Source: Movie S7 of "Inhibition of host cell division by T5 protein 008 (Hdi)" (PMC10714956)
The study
The authors examine what the T5 gene 008 product does to its host, Escherichia coli, using plasmid expression, host mutants, phage with or without the gene, and time-lapse microscopy of the cell division protein FtsZ, which assembles into a ring (Z ring) at the division site.

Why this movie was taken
It is one of three infection movies that vary the host FtsZ or the phage. Here E. coli K-12 carrying FtsZ with the F268V substitution, tagged with mNeon, is infected with wild-type T5 (gene 008 present) at about 20 phages per cell, then spotted at once on a 1% LB-agarose pad. Green is FtsZ-mNeon; bright bands across cells are Z rings. The grey image showing the cell bodies is probably phase contrast (a phase objective was used). Single panel, 100x objective, one image every 30 s for 20 min; the printed clock reads min:s from infection. Scale bar 5 µm, according to the matching figure.

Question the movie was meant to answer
What happens to the FtsZ signal and to the cells of this strain over 20 min after wild-type T5 is added?

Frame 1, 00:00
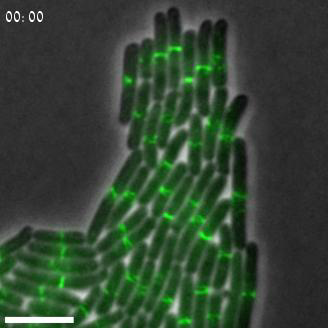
Escherichia coli divides by assembling FtsZ, a tubulin-like GTPase, into short, treadmilling filaments that gather at midcell as a Z ring. The ring recruits the enzymes that build the septum, while Min proteins and nucleoid occlusion normally keep FtsZ off the poles and the chromosome. Subunits exchange with a cytoplasmic pool within seconds, so a ring can be lost quickly if a phage protein blocks assembly. T5 binds the outer-membrane receptor FhuA and delivers its DNA in two steps; gene 008 probably lies in the first-entering segment, so its product could act early. The F268V change probably tests whether altered FtsZ escapes this protein; F268 lies in a region linked in other work to SulA inhibition.

At time zero the mutant FtsZ still builds rings. Many of these packed, smooth rods carry one FtsZ-mNeon band near midcell, over a dimmer cytoplasmic pool. Some cells have only faint, patchy or scattered signal, as expected if an unsynchronised population includes newborn cells and cells still assembling rings. Cell bodies are uniformly dark with intact outlines and no lysis. The phages are too small to see here, so this serves as the baseline before any visible effect of infection.

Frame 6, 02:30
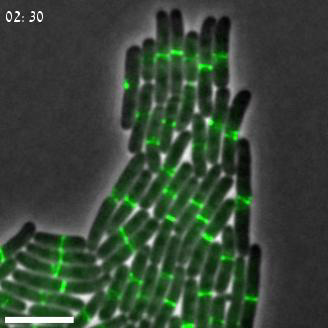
FtsZ is still assembling, turning over and moving to new division sites, so infection has not visibly disrupted most Z rings by 2.5 min. Most cells keep a band at the same midcell position. In the rightmost cell of the top row, scattered FtsZ patches have gathered into one band, as expected when filaments bundle and align into a ring. Two cells to its left, a bright signal at a narrow junction persists until about 2 min and then fades sharply, while a faint patch begins to form in the middle of the upper cell. This probably marks the end of septation, with released subunits reused in the daughter.

One ring does fail: in the leftmost cell of the top group, the FtsZ band crosses the cell until 2 min, then by 2:30 is a single spot at one side, with no constriction. A single cell cannot tell early inhibition from ordinary instability of a ring.

Some of the rings' added crispness comes from better focus after time zero. Cell bodies stay dark and intact. T5 may have only begun delivering its first DNA segment, so intact rings do not yet show that F268V protects FtsZ; the gene 008 product may simply not have accumulated.

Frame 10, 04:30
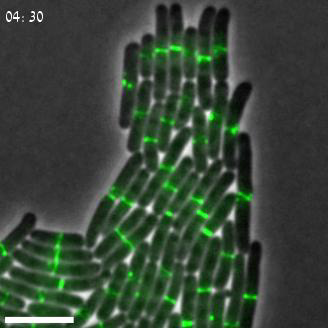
The cells are still growing and building Z rings at 4.5 min, so infection has not visibly stopped FtsZ assembly. In the row below the top group, the leftmost cell gathers a diffuse patch into a faint band, and its right-hand neighbour tightens two patches into one crisp band by 3:30. The leftmost cell of the top group does less well: its collapsed ring stays a spot at one side, and at about 4 min a second patch separates from it toward the cell's middle. The two stay discrete, so this may be a broken ring fragmenting, or filaments trying to spread around the circumference again.

Late division also continues: the polar remnant left after the earlier septation disappears by about 3:30, and a short band near the colony's centre narrows slightly, probably as its septum constricts. The upper cells are pushed outward more than those below, consistent with elongation.

In other work, T5's first-step genes are expressed within minutes of infection, so gene 008 product could be present by now, but this movie cannot show whether it is. In the companion movie of wild-type FtsZ under the same phage, more than half of the bright bands and foci are already gone by 4:30. Continued assembly here therefore favours protection by F268V over too little inhibitor, if these cells were infected at a similar pace.

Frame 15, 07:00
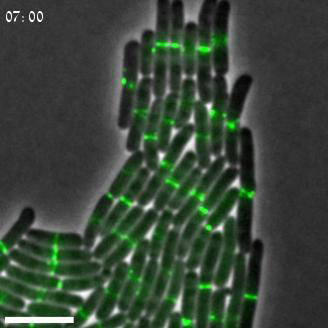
The mutant cells can still finish septation and pass FtsZ to new division sites at about 7 min. The short band near the colony's centre, noted earlier as narrowing, shrinks to a spot and is gone by 7:00, while a weak FtsZ patch gathers midway along the cell above it, probably that division's daughter. Between the centre and the right-edge cell with the broad ring, another ring contracts to a dot. At the left edge, a ring narrows as faint FtsZ appears in both halves, probably recycled subunits marking future division sites.

Not every ring follows this path. In the lower right, one midcell band fades without visibly narrowing and is lost by about 6:30, and a few nearby bands dim, yet neighbouring rings stay sharp. This could be early inhibition in some cells, ordinary instability or a slight focus change.

The leftmost upper cell still has two separate patches and has not rebuilt its ring. Upper cells are pushed farther outward, consistent with continued elongation, and no cell lyses.

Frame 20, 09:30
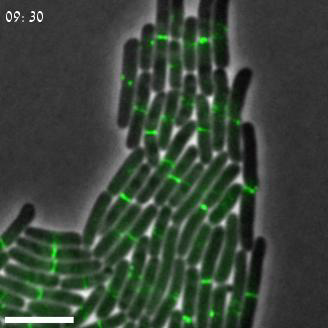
Septation still goes to completion in several cells, but some other cells now lose FtsZ without dividing. In the upper row, one of two neighbouring bands shrinks and disappears by about 9 min, a boundary appears there, and FtsZ returns as weak patches near the middle of the lower daughter. The dot seen at 7:00 and a ring in the left cluster also vanish, leaving separated daughters.

By contrast, an oblique cell near the colony's centre loses its band by 8:30 yet remains one long rod with no visible constriction, so this ring probably disassembled before septation. The uppermost right-edge ring also dwindles to a spot without a clear septum.

FtsZ can still assemble: a faint band in an upper-middle cell becomes crisp by 9:30. General inhibition is therefore not evident, though partial gene 008 activity in some cells is possible. Bleaching may explain modest dimming, but not selective ring loss beside persistent rings. No cells lyse.

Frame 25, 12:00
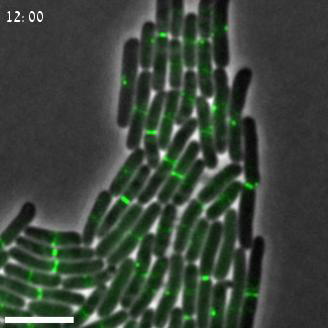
Infected cells have begun to burst. Between 9:30 and 10:00 two long cells near the colony's centre vanish, leaving pale gaps that neighbours then partly fill. One is probably the oblique rod that lost its ring by 8:30, so that loss may have reflected a failing cell rather than FtsZ inhibition. The second also had no clear ring. Such abrupt loss fits envelope rupture. Because T5's normal lysis comes much later in other work, damage from about 20 phages per cell is a plausible but unproven cause.

Surviving cells still divide. Between the surviving neighbours of the oblique gap, a bright constricted spot dwindles as a boundary sharpens, and an upper-row band likewise fades at a junction. Several other rings stay crisp, including one at the right edge and those in the left cluster. Yet an upper-middle band becomes diffuse without obvious division, so FtsZ loss remains uneven. The leftmost cell's two patches become one spot, not a ring.

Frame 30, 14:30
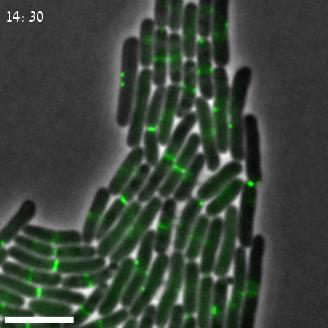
Surviving cells are still constricting Z rings and assembling new ones at 14.5 min, so wild-type T5 has not imposed a general block on this FtsZ variant. The broad right-edge ring contracts to a spot as a boundary forms between its two halves, and the lower-right midcell band shrinks away, leaving two separated cells. In the upper row, the band at the junction fades while FtsZ gathers midway along the cell below it, fitting reuse of subunits for that daughter's next division. A rod near the colony's centre also gains a midcell band.

Weak assemblies are less secure: a diffuse double band in one upper-right rod and a faint band near the upper-left edge disperse by about 14:00, with no septum visible. Rings that have not matured may be more sensitive to partial inhibition or infection stress, but they can also be naturally unstable. The leftmost cell's spot splits into two foci along one side, still not a ring. No further lysis is evident.

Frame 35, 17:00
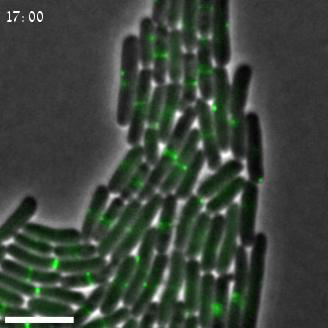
Surviving cells still complete the whole division cycle at 17 min, recycling FtsZ from a finished septum into new assemblies. The clearest case is the oblique pair left of the colony's centre: its constricted spot fades by 15:30, and within about a minute FtsZ gathers near the middle of both daughters. Such rapid relocation fits released subunits refilling the cytoplasmic pool and assembling again. The right-edge septum also finishes, leaving only a small polar focus, and one ring in the left cluster disappears as a boundary separates its daughters. A long upper-left rod gains a faint midcell band, so new assembly is not confined to newborn cells.

Some assemblies still fail: the lower right-edge rod loses its band by about 16:00 without visible constriction, while its neighbour gains a diffuse patch. The two central rings persist. This uneven loss fits partial inhibition or infection stress, but not a general block of the F268V protein. No new lysis is evident.

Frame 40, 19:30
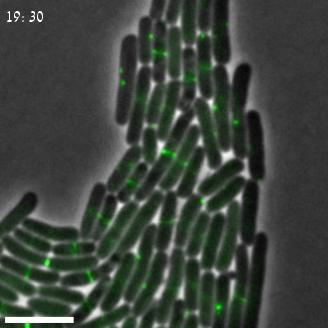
The F268V FtsZ still supports assembly and septation at 19.5 min, close to the end of the recording. In the left cluster, the lower ring fades by about 18:30, leaving a clear boundary between daughters, while the brightest ring shortens towards a spot, probably as its septum closes. Above it, a short cell gathers diffuse FtsZ into a midcell band by about 19:00, and a rod near the colony's centre condenses its patch into a thin band. Sharper focus after 17:00 adds crispness, but cannot alone explain this gradual ordering.

Maturation remains uneven. The lower right-edge patch tightens into a band by 17:30, then weakens; one of the two central rings also dims, and the leftmost cell keeps two foci without a ring.

This argues against a complete block of this variant. The late thinning of rings need not mean partial inhibition by the gene 008 product: in the companion movie of wild-type FtsZ with phage lacking the gene, bright bands also become scarce by this time, so bleaching or general infection stress can do it. I see no clear new lysis, although small dark fragments between cells could be remnants.

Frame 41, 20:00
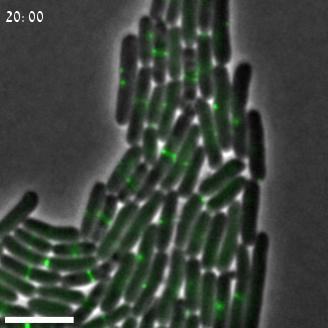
FtsZ F268V remains assembled at a smaller set of division sites as the recording ends, and little else changes in these last 30 s. Bands persist in the left cluster, near the upper row and in the oblique cell near the centre, where signal still spans the cell width. The thin band in the central rod now shows mainly as a focus at one edge. It may be an unstable, incomplete ring, but slightly softer focus could also hide its fainter part. The leftmost cell's foci still have not become a ring.

One upper-middle rod still looks mottled, with paler stretches between dark ones, as it has for the last few minutes. This could be altered cell contents after infection, early envelope damage or overlapping, tilted cells, so I would not call it lysis.

Over 20 min, wild-type T5 did not abolish Z-ring assembly or septation in this strain, although some rings were lost without division and two cells probably burst. That fits F268V resistance to the gene 008 product, especially because wild-type FtsZ loses most bright rings within about 6 min in the companion movie, but neither movie confirms infection or gene 008 expression in each cell.

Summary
FtsZ filaments gather at midcell as a Z ring that directs septum building; when the septum closes, released subunits can assemble in the daughters. At 00:00 many rods carry a ring, and by 04:30 scattered FtsZ has condensed into crisp bands, although the leftmost upper cell's ring collapses to a side spot at 02:30 and is never rebuilt. Several rings shrink and vanish at new cell boundaries from about 07:00, while a few disappear without visible constriction. Two long, touching cells disappear together between 09:30 and 10:00, probably by envelope rupture. The right-edge septum finishes between 14:30 and 17:00, and by 17:00 the oblique pair left of centre has FtsZ near midcell in both daughters. Assembly therefore continues late, but the population changes: bright bands and foci number about 32–38 through 07:00, about 22 at 12:00 and about 15 at 20:00, while overall FtsZ-mNeon signal falls by about two thirds. Completed divisions explain part of this. Bleaching probably explains much of the dimming, since uninfected F268V cells in a companion movie dim at least as much over as many images. Most cells remain intact at 20:00.

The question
FtsZ F268V is not abruptly or uniformly dispersed after wild-type T5 is added. Rings persist, constrict and form anew, and cells divide, while the number of strong rings falls and two cells probably burst. The movie answers the descriptive question clearly: compare 00:00 and 04:30 with 12:00, 17:00 and 20:00. The band in the long oblique rod near the colony's centre lasts throughout. On resistance, the companion movies help: wild-type FtsZ under the same phage falls from about 33 bright bands and foci to about 6 by 05:30, whereas with phage lacking gene 008 it keeps about 30 at 04:30 and thins only later. Early ring loss therefore needs both gene 008 and wild-type FtsZ, as expected if F268V resists the gene product; the late thinning needs neither. Each movie is one field, the counts use a fixed brightness limit on differently displayed movies, and infection is not shown in each cell.

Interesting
First, elongation slows. The leftmost upper rod grows from about 6.1 to 6.7 µm by 09:30 and then stops, and the right-edge pair grows from about 8.4 to 9.8 µm by 12:00 but only to about 10 µm at 20:00. T5 takeover of host metabolism could cause this, as could crowding or pad conditions. Confidence is moderate; an uninfected control on the same pad, with all cells measured, would test it.

Second, the two abrupt losses before 10:00 come much earlier than normal lysis, which for a T5-related phage was seen at about 40 min (PMC13250531). Damage from many phages attaching to one cell is possible, and the cells' contact suggests a shared local cause. I am fairly sure the cells were lost, but unsure why. Varying phage dose, adding a membrane-permeability dye and testing hosts lacking FhuA would help.

Third, some rods look mottled at 16:00–20:00, including an upper-middle rod and the oblique pair's daughters, and several of these retain FtsZ bands. Wild-type FtsZ cells infected with the same phage also become beaded, so the change is not special to F268V. Altered nucleoids are one possibility, because T5's A1 protein is needed to degrade host DNA (PMC13250531); early envelope damage or overlap are others. Confidence is low; DNA and membrane dyes with focal stacks would distinguish them.

